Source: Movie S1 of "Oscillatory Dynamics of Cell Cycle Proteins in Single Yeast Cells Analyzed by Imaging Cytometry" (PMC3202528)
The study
The authors film 16 strains of budding yeast (Saccharomyces cerevisiae), each with GFP fused to the C-terminus of one cell cycle protein, and an untagged strain. They measure fluorescence in individual, unsynchronised cells and note when buds emerge.

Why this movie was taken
It is an example from the strain in which Cln2, a G1 cyclin, carries the GFP tag. Cells grow at 30°C in synthetic complete medium with 2% glucose, under a thin agar slab. Single panel: the grey image appears to be phase contrast, with GFP overlaid in green (brighter green means more Cln2-GFP, plus some cell autofluorescence). 60× objective. In the standard experiments images were taken every 5 min for up to about 5 h, in one autofocused plane; the caption does not say whether this movie is from those or from the z-stack series, but a single plane is likely. No clock or scale bar is visible in the frames supplied.

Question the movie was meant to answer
Does the Cln2-GFP signal in individual cells change over time, and if so, how does this relate to budding?

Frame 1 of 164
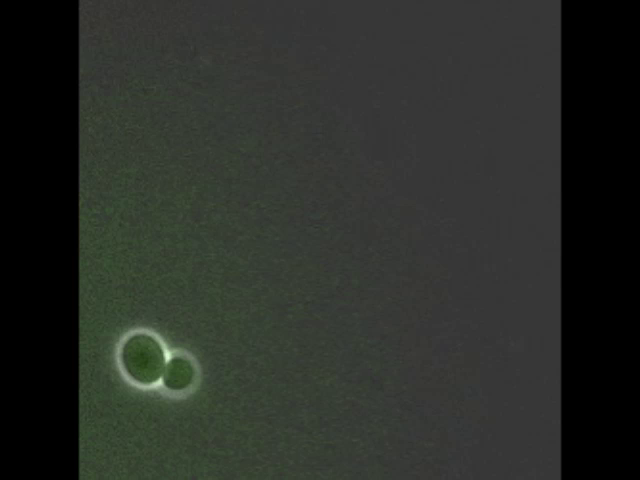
The system is a pair of budding yeast cells about to found a small colony, and the question is when each cell makes Cln2. From other work, Cln2 is a G1 cyclin that activates the kinase Cdk1 at Start, the point of commitment to division. Early G1 activity, with dilution and phosphorylation of the repressor Whi5, frees the transcription factor SBF to switch on CLN2. Cln2-Cdk1 then reinforces its own transcription and promotes budding and entry into S phase. SCF-Grr1 ubiquitination makes Cln2 short-lived, and mitotic Clb-Cdk1 shuts SBF off, so Cln2 should come as one pulse per cycle, around bud emergence. Daughters are born small and usually spend longer in G1. The GFP reports Cln2 protein, blurred by the time the fluorophore takes to mature.

Here a larger cell, probably the mother, is joined to a smaller partner that is either a large bud or a newly divided daughter; phase contrast cannot show whether cytokinesis is complete. Neither carries a new small bud. Both have only a faint, diffuse signal, with no clear nuclear or bud-neck concentration. That fits low Cln2 late in the cycle or in early G1, but autofluorescence and the uneven background glow could account for much of it, so this frame alone cannot establish a Cln2 level.

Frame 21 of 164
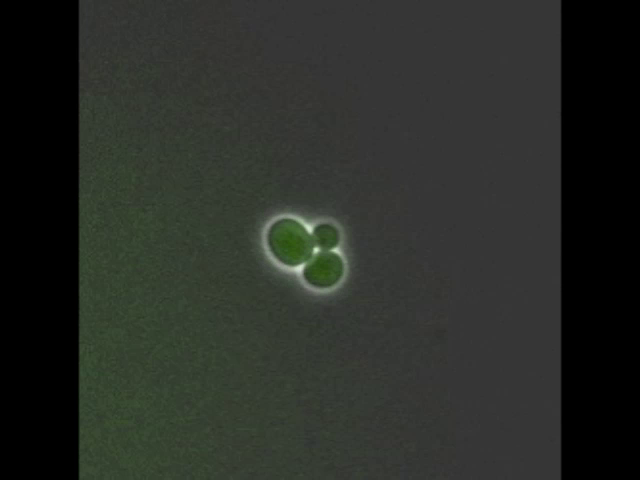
The larger cell has passed Start and begun a new cycle. Its Cln2-GFP signal rises before any bud is visible, then a tiny bud appears beside its junction with the partner and enlarges steadily to the current frame. The bud appears to belong to the larger cell, which makes that cell the mother and its partner probably a separated daughter rather than a large bud. Budding next to the previous division site fits the axial pattern known from haploid cells.

The mother's rise is probably in part SBF-driven CLN2 expression, with Cln2-Cdk1 helping to polarise actin and secretion toward the bud site through Cdc42. However, the unbudded daughter brightens almost as much over the same images, so part of the rise may be shared, from focus or from the pair's move across the field. Background glow does not explain it, since the glow around the cells falls by about half as they brighten. The mother's signal has slipped only slightly from its maximum. The daughter has grown but remains unbudded, consistent with a longer G1. The bud is dimmer, partly because it is thin.

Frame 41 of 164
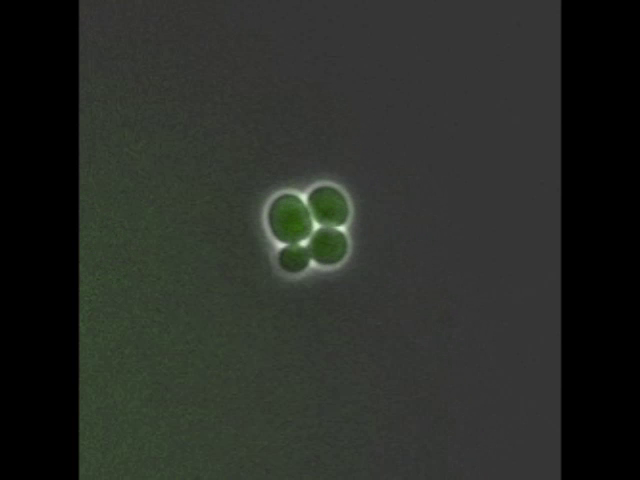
The daughter has now passed Start, about a bud-growth period after its mother. Its Cln2-GFP signal climbs a little further while it is still unbudded, is brightest around the time a tiny bud appears on its free side, then falls by about a fifth as that bud swells. This rise and fall looks like one Cln2 pulse, though a shallow one. The fall probably reflects SBF shut-off by Clb-Cdk1 and continuing SCF-Grr1-dependent degradation, with some dilution by growth. The later budding fits the small daughter's need to grow in G1.

The mother's signal falls just as much while her first bud grows almost to the daughter's size, so her own first pulse has now ended. She is dimmest while the daughter is still near its maximum, then brightens again as the daughter dims, which makes lamp or background changes an unlikely cause. Her new brightness holds to the current frame with no new bud visible, so she may be starting another Cln2 rise after dividing, although separation cannot be seen. The daughter's enlarging bud now touches the mother, as the cells pack into a compact cluster.

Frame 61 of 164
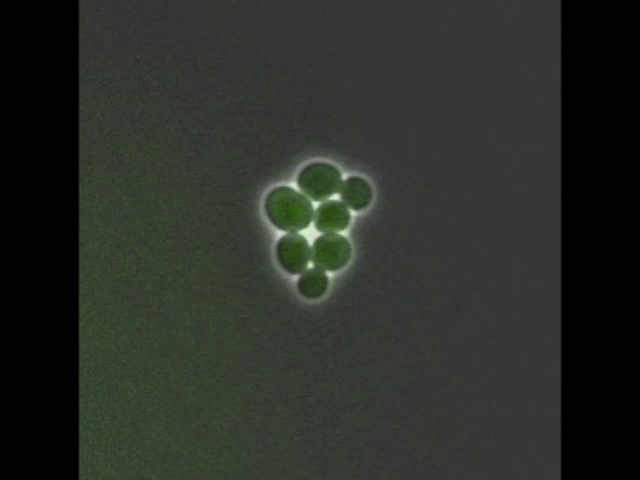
Three cells have started new cycles, each with its own Cln2-GFP pulse. The mother's earlier brightening now looks like a real rise: it persists, then a second bud emerges between her and her first daughter, again near an old division site, and her signal falls as that bud swells. The first daughter brightens next and buds at her outer edge; the founding daughter then peaks around the time a bud appears between her and her own first bud. Her peak makes her the likelier parent, though contact hides the neck.

Both cells dim as their buds grow. These staggered peaks argue for cell-autonomous SBF switching on and off, with rapid Cln2 turnover, rather than shared illumination changes. The mother's daughter buds soon after her, so its G1 delay is short here, probably because it was born large.

The mother and her second bud brighten again at the end, perhaps after dividing, but this could be focus. The founding daughter's first bud has enlarged without a clear bud of its own, consistent with growth in G1.

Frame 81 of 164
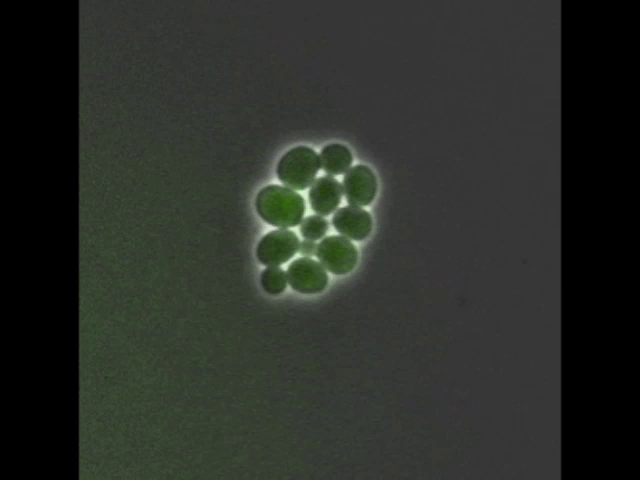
Most of the colony has re-entered the cycle: five new buds emerge, with parental Cln2-GFP peaks that largely precede them. The brightening of the mother and her second bud now looks like genuine Start entry, since two buds appear almost together where they touch; contact makes the mother's larger one a likely assignment. Both cells then dim, probably through SBF shut-off and degradation.

The mother's first daughter peaks next and buds beside her own first daughter. In the founding daughter's branch, one older cell peaks and buds at its outer edge; the other peaks later, just before a tiny bud appears on its inner side. This order again argues against shared illumination changes.

The second bud's quick budding shows G1 is not always long in new cells, whereas the first daughter's offspring grows but stays dim and unbudded, probably still below Start. The mother brightens again as her likely third bud nears full size, which suggests another pulse around division, though separation remains invisible.

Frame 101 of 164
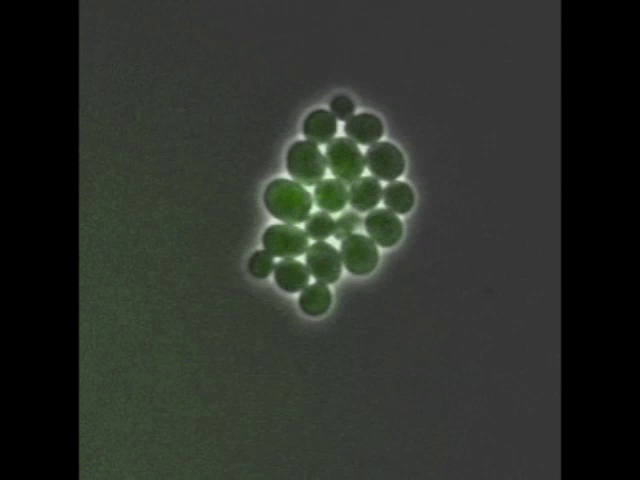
A further round of Start runs through the colony, taking it from about 12 visible cell bodies to about 19, each new bud following its own local timing. The mother's bright phase now reads as a genuine Cln2 pulse: a bud emerges on her inner side and she dims. The cell at the far tip of the founding daughter's branch peaks and buds outward at about the same time. An edge cell that had been dim and the mother's second bud reach their peaks next, with new bodies between them and their neighbours. The mother's first daughter brightens together with its own first daughter, and two buds appear beside them at the opposite end of the colony. Another cell of the founding daughter's branch peaks last as a bud appears at the outer edge. Buds in the crowded interior have no certain parent.

Most parents dim as their buds swell, again consistent with SBF shut-off and Cln2 degradation. The mother brightens once more as her newest bud approaches full size, while her likely third bud, dim until now, brightens without a clear bud of its own. It is probably only now nearing Start, a full cycle behind her, as expected of a daughter with a longer G1.

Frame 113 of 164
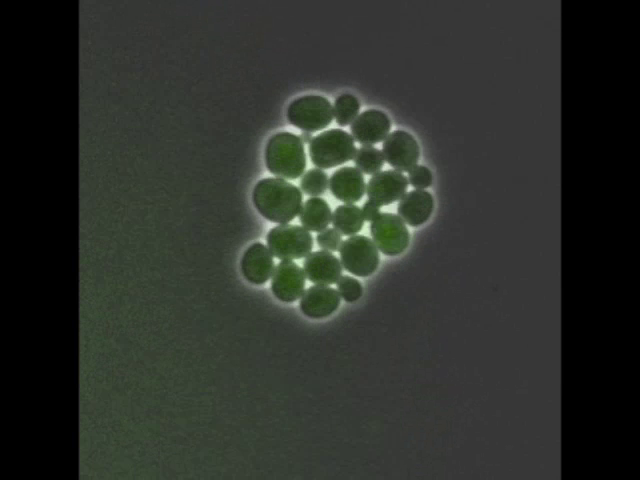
The colony runs through another staggered round of Start, going from about 19 to about 26 visible cell bodies. The large edge cell that was brightest, probably the mother, dims before a bud comes into view on her inner side. A bright neighbour deeper in the colony dims over the same period, and a bud that may be its own swells beside it. Both fit Cln2 degradation once SBF is switched off.

As these two fall, two other cells rise. One at the opposite edge brightens before a small bud appears at its inner side, and one next to the mother stays bright as a tiny bud appears. Opposite changes at the same time again argue against shared illumination. The latter's signal looks patchy, perhaps partly nuclear, but no nuclear marker confirms this.

Other new buds have uncertain parents because several cells touch them. One cell near the lower tip brightens last without a visible bud, so it may be approaching budding. The brief ring-like look of one cell is probably defocus, not Cln2 moving to the cortex.

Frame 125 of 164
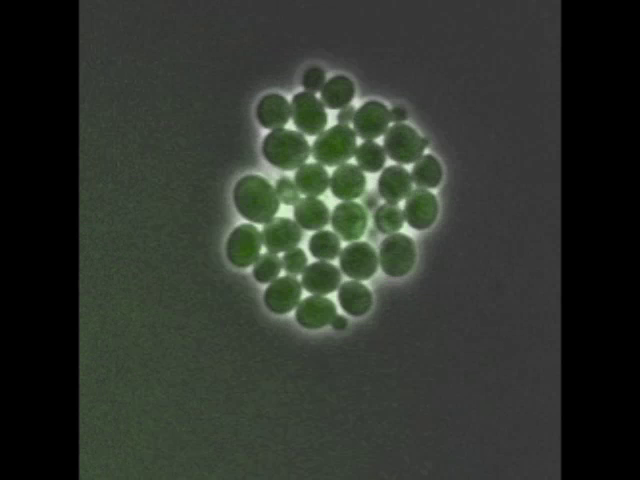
The colony starts another staggered round of budding, rising from about 26 to about 35 visible cell bodies. Two cells that were bright, the mother's neighbour and the cell at the opposite edge, dim as their buds swell, consistent with SBF shut-off and continuing Cln2 degradation. The probable mother does the reverse: she brightens again while they fade, then dims somewhat as a small bud appears on her inner side, which suggests another complete Cln2 pulse.

The cell at the top brightens as a bud emerges on its outer side. The lower-tip cell that was bright but unbudded now dims as a bud appears beside it, supporting the earlier guess that it was near budding, although neighbours could also be the parent. Two edge cells bud with only modest brightening, so pulse height varies or brief peaks are missed.

An interior cell and one at the lower edge are now bright. The lower-edge cell already carries a tiny bud, so it has passed Start. The interior cell is close to budding or has just begun, since a faint small body lies at its outer end. The mottled, rimmed look of some crowded inner cells is probably defocus rather than Cln2 relocation.

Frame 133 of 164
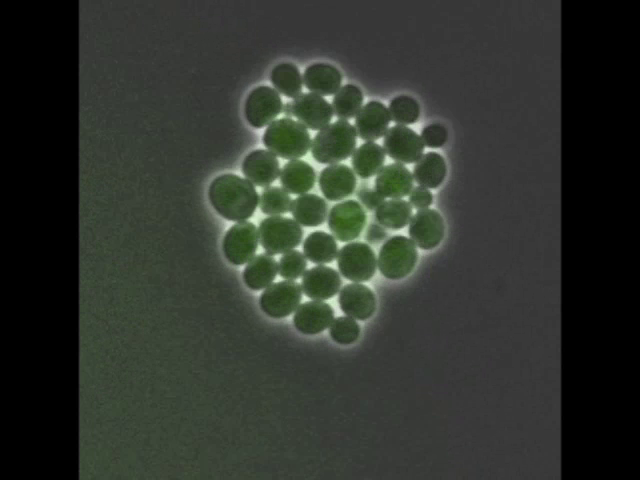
Buds begun in the last round now swell, while other cells go through Start. The interior cell that was bright dims as a bud at its outer end, possibly its own, enlarges. The lower-edge cell dims while its bud fills out. The probable mother also dims as her inner bud grows. All three fit SBF shut-off and continuing Cln2 degradation.

Over the same period, a large, dim cell above the mother brightens, with a concentrated patch that could be nuclear, then fades slightly. A new body appears between the two. It is first a blur and then, one image later, a sharp and already sizeable cell, so it probably grew above or below the focal plane before being pushed into it. Its apparent sudden growth is therefore not a bud growth rate, and either cell could be its parent. Another inner cell brightens as a small bud appears nearby. An edge cell at the lower right also brightens with no clear new bud, so it may be nearing Start.

The mottled central cell now looks sharper, supporting the defocus reading, so its brightening may partly be focus. Visible bodies number about 38, and growth pushes the edge cells outward.

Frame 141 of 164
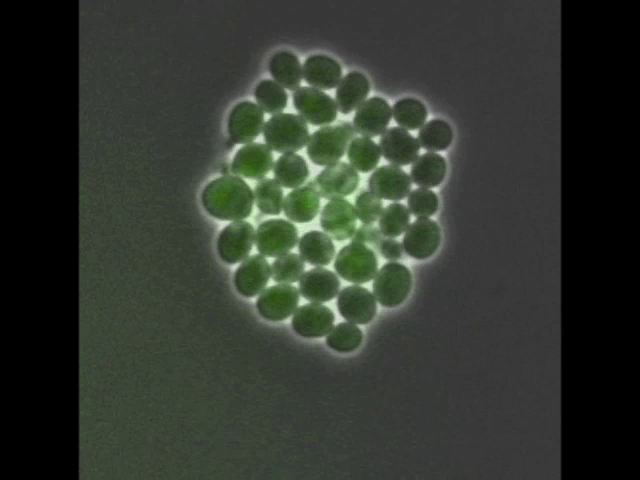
The probable mother has started another Cln2 pulse. Her signal climbs steadily as her inner bud enlarges, and the cell above her brightens too. Two tiny outgrowths have just appeared at the outer margin, one between these two cells and one just above; they look like new buds, but parentage is unclear. SBF has probably reactivated in both parents.

Other cells are past this phase. The large cell higher up that was bright fades, as does the lower-right edge cell while a small body on its inner side swells, possibly its own bud. Both fit SBF shut-off and continuing Cln2 degradation. An inner cell near the mother peaks and then eases, whereas two other interior cells brighten last, so timing remains cell-autonomous.

About 40 bodies are visible besides the tiniest buds. The central cells turn mottled and washed out, probably because crowding squeezes them out of the focal plane, so their Cln2 levels cannot be judged.

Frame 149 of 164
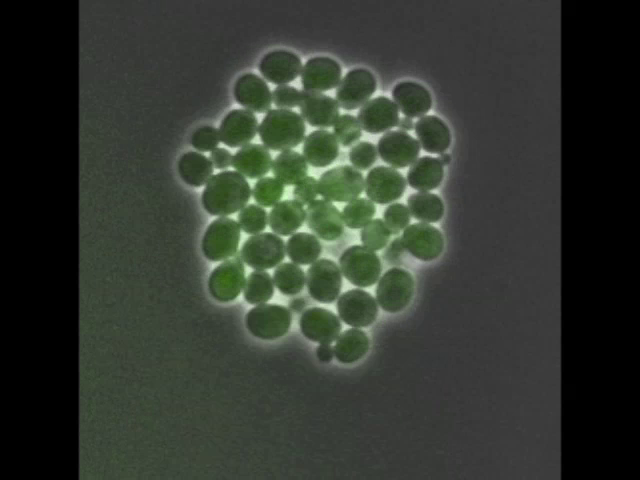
The two outer-margin outgrowths are now confirmed as buds. They swell rapidly into clear bodies while the probable mother, still bright early in the interval, dims. The cell above her peaks slightly later and then fades. This order fits Cln2 accumulating around budding, then SBF shut-off with continuing degradation, though contact still hides which cell made which bud.

The bright lower-edge cell also dims, and a small body appears on its inner side. At the lower tip a new bud emerges between two cells: the upper one brightened beforehand and now fades, making it a plausible parent.

Meanwhile, a cell at the lower left edge brightens steadily without a clear bud, probably passing Start, and its concentrated patch may be nuclear. The small inner cell beside the mother, possibly her latest daughter, also brightens, but sharper focus could contribute. A tiny bud at the opposite edge appears beside dim cells, so a brief or weak pulse may have been missed. Visible bodies reach about 50.

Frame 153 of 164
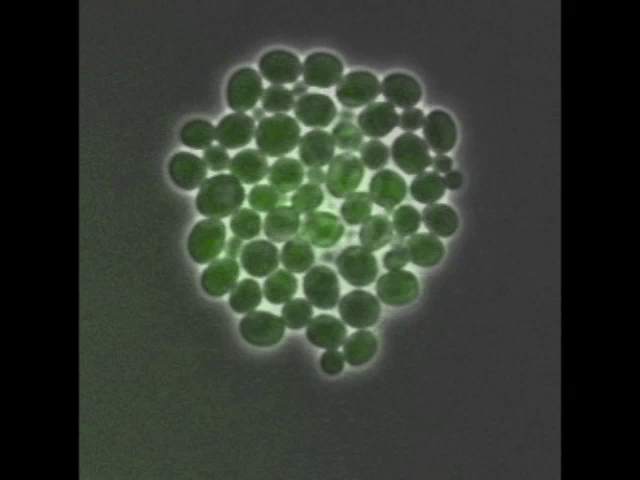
Buds swell across the colony while a new set of cells reaches high Cln2. The whole change arrives in a single step, so the order of events within it cannot be read. The lower left edge cell that had been brightest fades by about a tenth and loses its bright patch, as expected from SBF shut-off and Cln2 degradation. The cell above it keeps the same overall brightness, but its signal gathers into a concentrated patch that could be nuclear or a matter of focus. A small body lies on the inner side between them, and either could be its parent.

The lower-tip bud and the body between the lowest cells enlarge. At the opposite edge the tiny bud swells, and another small body appears behind it, beside cells that stay dim; their Cln2 pulses were probably weak or already over. At the lower right, one edge cell dims slightly while the one below brightens by about a third without a clear bud. These neighbours changing in opposite directions again point to cell-autonomous pulses.

A central cell also brightens strongly, but crowded inner cells shift and sharpen, so focus could contribute. Bodies number in the mid-50s.

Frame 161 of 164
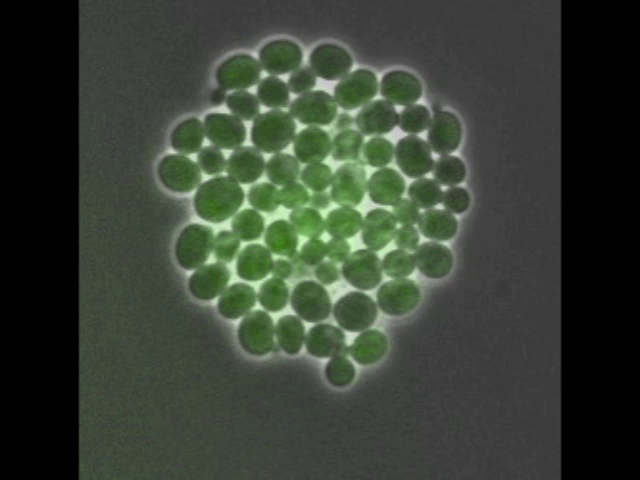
The colony has started another wave of budding, reaching the mid-60s in visible bodies. The upper of the two bright lower-left edge cells has passed its Cln2 peak: its signal falls as the body on its inner side swells, which makes it the likelier parent and fits SBF shut-off with continuing Cln2 degradation. Its fall runs against a general brightening, so it is unlikely to be illumination. The probable mother brightens by about a third in the last step, more than most cells, which suggests that she is entering Start again.

At the upper left, a previously dim edge cell brightens as a tiny bud appears on the outer margin beside it, probably a new Start event. The small buds at the top, right edge and lower tip keep enlarging, and another tiny outgrowth appears by the upper right edge cell, which stays fairly dim. The lower-tip cell also brightens, mostly before the last step, with a small body on its inner side.

However, about nine in ten cells brighten together in the last step, by some 14% in the median, so focus or illumination may contribute and modest rises there are weak evidence of Cln2 synthesis. The bright central cell cannot be followed reliably, because crowded neighbours shift and change focus as small bodies come into view among them.

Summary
Budding yeast cells commit to division at Start. Other work shows that SBF switches on CLN2, Cln2-Cdk1 reinforces this and promotes budding, and SCF-Grr1 degradation plus Clb-Cdk1 repression of SBF ends the pulse. Here Cln2-GFP behaves as expected of this circuit, although the movie shows none of the other components.

In frames 1-21 the mother brightened and budded, though her unbudded daughter brightened almost as much. The daughter budded next, dimming by frame 41 as its bud grew. By frame 61 seven cell bodies were visible, with staggered pulses in three cells. Further rounds gave about 12 bodies at frame 81, 26 at 113, 40 at 141 and the mid-60s at 161, about five doublings. The mother pulsed throughout, peaking near frames 13-17, 41, 61, 81, 97-101, 117 and 141, and rising again at 161. Late crowding blurred inner cells.

There is no clock, and the 164 frames are only 41 separate images, each held for four frames. At 5 min per image the movie would last about 3.3 h, within the standard experiment, but the mother's period of about five images would then be some 25 min, too fast for yeast. The real interval was probably longer, perhaps 15-20 min if her cycle took a typical 75-100 min, so frames cannot safely be converted to minutes.

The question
Yes: Cln2-GFP rises and falls in individual cells, generally climbing before a bud is visible, peaking within an image or two of bud emergence and falling as the bud swells. The mother's later peaks stand about 25-55% above the preceding troughs, before any autofluorescence is removed. Frames 33-61 (mother, first daughter and founding daughter in turn) and 141-149 (probable mother and the cell above her) show it best. Neighbours changing in opposite directions (33-41, 101-113) argue against shared illumination.

The limits are uncertain parentage, defocus in the interior, shared brightening at the start and near frame 161, images that are coarse relative to a pulse, and no untagged strain here to set autofluorescence. Cln2 lives about 10 min (PMC5221467), and one group could not detect a Cln2-YFP fusion because it is degraded faster than it matures (PMC2797597). The visible GFP is thus probably a delayed fraction of total Cln2, and exact lead times remain unresolved.

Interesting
1. The mother's Cln2 troughs recur every 20 frames (33 to 153), and her signal usually climbs again as her newest bud nears full size. Her first daughter and second bud pulse about as often, at their own phases. She may re-enter Start almost immediately after dividing, with little G1. Confident for the rhythm, moderately sure for the short G1, as division is unseen. A bud-neck septin marker plus Whi5-mCherry would time Cln2 against cytokinesis and Start.

2. New cells differ in G1 length: the mother's first two daughters peaked within about one image of her next pulse, whereas another, her likely third bud, stayed dim for about a cycle and peaked only at frame 101. Birth size and daughter-specific control of CLN3 by Ace2 and Ash1 could both contribute, since other work finds that these factors shift the size needed for Start without replacing size control (PMC2756959). Moderately sure, as lineages are inferred. Segmented birth volumes, in wild-type and ace2Δ ash1Δ cells, would separate these.

3. Some bright cells show a concentrated patch (113, 129-133, 141, 153), and some edge cells bud with weak pulses (125, 153). Cln2 is reported as predominantly cytoplasmic (PMC3405998), but it carries nuclear import and export signals (PMC5221467), so a brief nuclear share near Start is possible. Low confidence: thickness, vacuoles and focus could produce both. A nuclear marker, z-stacks and untagged controls would test this.

